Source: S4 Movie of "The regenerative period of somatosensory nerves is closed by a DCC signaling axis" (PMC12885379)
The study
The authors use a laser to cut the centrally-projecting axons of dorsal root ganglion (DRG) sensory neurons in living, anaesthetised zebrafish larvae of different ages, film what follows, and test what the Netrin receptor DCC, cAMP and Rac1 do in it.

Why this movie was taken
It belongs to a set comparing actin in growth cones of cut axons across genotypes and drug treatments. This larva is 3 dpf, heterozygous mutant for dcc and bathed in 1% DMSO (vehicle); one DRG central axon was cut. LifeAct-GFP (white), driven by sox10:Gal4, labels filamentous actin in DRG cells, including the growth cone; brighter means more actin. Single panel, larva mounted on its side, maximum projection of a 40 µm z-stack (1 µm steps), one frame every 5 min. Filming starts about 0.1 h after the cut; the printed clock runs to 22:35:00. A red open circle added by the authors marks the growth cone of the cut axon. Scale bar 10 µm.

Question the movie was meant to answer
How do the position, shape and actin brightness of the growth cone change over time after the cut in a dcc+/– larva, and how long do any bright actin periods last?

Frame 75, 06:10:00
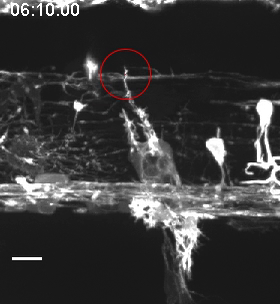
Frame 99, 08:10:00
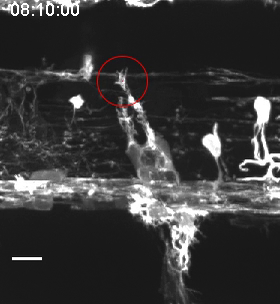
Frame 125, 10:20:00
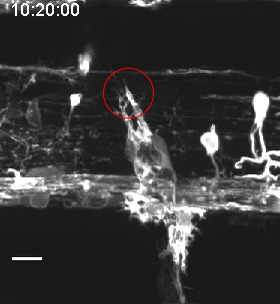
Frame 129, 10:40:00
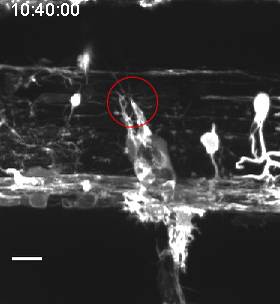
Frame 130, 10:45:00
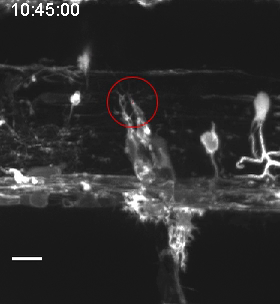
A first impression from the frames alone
Both large advances leave the actin focus behind instead of carrying it forward. Seen: near 05:00 and again near 19:30 actin gathers at a stalled tip, then a thin, modestly bright tip moves out ahead of it (about 10 µm by 05:50, about 6 µm around 19:35), leaving the focus on the shaft. A smaller advance at 18:20-18:35 also has a thin extension ahead of the focus. Inference: the focus could be a stationary anchor or store from which a leader grows, or an obstacle that must be released, rather than the leading invasive machine. Other bright phases (09:25-10:00) are followed by retraction, so the focus alone is not enough.

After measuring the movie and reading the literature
Nerve tip moves past a fixed actin clump
In one cut zebrafish sensory nerve, the growing tip moved several micrometres past a bright actin clump in three of three advances, but the episodes differ in detail and involve two neurites, other filmed axons show no consistent rule, and bright pauses followed by dimming were already described.

After its central axon was cut, this dcc+/- ganglion sent two neurites towards the spinal cord entry region. What the first reader's inference needs (faster imaging, a volume or microtubule marker, depth, a timed perturbation) is missing, and the one test possible here, across six movies, gave no general rule.

Seen: in three of three advances of this larva the tip ends ahead of dense actin. From about 05:15 the marked tip draws away from 5.5 to about 14 µm. Near 19:30 a clump fixed since at least 17:45 stays fixed while the marked tip goes from 0.8 to 7.5 µm away. Drift is at most about 1 µm.

Only the last advance cleanly fits the description. In the first, a thin process was already ahead of the clump by 04:30-04:55, the authors' circle hopped between them, and the clump dimmed and broke up as the tip left, so later 'focus' positions may be ordinary beaded shaft. At 09:00 the leading tip was bright. The circle changes neurite around 11:00, and in the last advance the dim leader lies beside a second strand, so it may not be the same neurite.

Elsewhere, tip actin fell in 17 of 24 advances of at least 3 µm (p = 0.07). It predicted the next advance in one movie of six, weakly (S9). Shifts from tip to trailing were as frequent as the reverse, four each of 26. Some results lean the reader's way: S9 dimmed in six of six advances and S5 in three of three, although in S5 the bright column visibly lengthens with the tip. Lookalikes in S3 and S9 involve a neighbouring labelled structure and a second branch.

The simplest account, inferred, is that a paused growth cone is compact and actin-dense and a thin process leads when growth resumes. Nothing shows an anchor, store or obstacle. Nor is an invasive role excluded: the authors' invadopodia push in depth, which the projection removes.

Fig 5A plots bright and dim phases at the growth-cone centre and appears to show this larva at 18 and 21 h. The same group showed in uninjured pioneers that actin concentrates during the stall and disperses afterwards, with distance to tip measured. What remains is one advance in one axon where the clump persists on the shaft for about 25 min or more.

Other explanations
Rivals overlap and are not exclusive.
(1) Different neurites or cells: leader belongs to a neurite passing a stalled one. For: two neurites throughout, handover at f130-137, converging strands f230-238; sox10 also labels glia. Against: in the first advance the leader is continuous with the ringed focus. About 35% for the second advance, 10% for the first. Untested: needs single-neurite label.
(2) Circle-placement artefact: explains part of the suddenness (f63-64, f235-236), not the separation itself, which is visible without the circle.
(3) Drift: unlikely for f57-75 (about 1 µm) and f216-241 (<=1.2 px). A focus change was not measured separately.
(4) Completed invasion site, the axon then running on in the cord: about 20%; the authors' reading for the 18-21 h episode. Untested: no glia limitans marker here.
(5) Stationary anchor, reservoir or release checkpoint: about 5%. No test supports it, and 1 of 3 main advances matches it cleanly.

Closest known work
Nearest: PMC6362287 (Nichols & Smith 2019, Nat Commun; opened). Same: sox10 LifeAct-GFP, same axon type; actin concentrates at the growth-cone centre during stall and entry at the DREZ, then disperses; intensity plotted against distance travelled, and concentrate-to-tip distance measured (Fig 3b-d, legend and text read, image not viewed). Differs: uninjured pioneers; after entry the most intense actin is at filopodial tips.
PMC6996490 (Nichols & Smith, Cell Rep; passages opened). Same: regenerating axons, short LifeAct spikes at the DREZ (26 min), compact-bright vs spread-dim states. Differs: no focus left behind in the passages read.
PMC12885379 (source; opened): peak durations by genotype.
Left as new: only that in one advance of one axon the cluster stays fixed on the shaft for about 25 min or more after the tip leaves. Other search hits were not opened.

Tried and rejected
Kymograph tip threshold: dorsal fascicle contaminates it from f61; marker-to-focus distance used instead. First kymograph failed; second masked by the drawn circle.
Brightest-point offset searches only 6 µm, so in the first main advance it loses the old focus and reads 5.8 to 1.1 µm, nominally the opposite of the observation. It is also confounded elsewhere: S3's bright cross exists before the axon arrives; S8 is saturated around the ganglion. <=2.1 to >=4 µm: main f104 and f232, S5 f56 and f101. >=4 to <=2 µm: main f66, S6 f64, S8 f108, S9 f193.
S9 f192-208: a new branch leaves a bright growth cone that persists at a fork. S6: its single scored event brightened (log ratio -0.66); S8: 3 of 7 dimmed, mean -0.07. Event counts differ (26 in a check) because a check trimmed windows. Drift correction in other movies is approximate and marker jumps inflate some events. Genotype effect not tested.

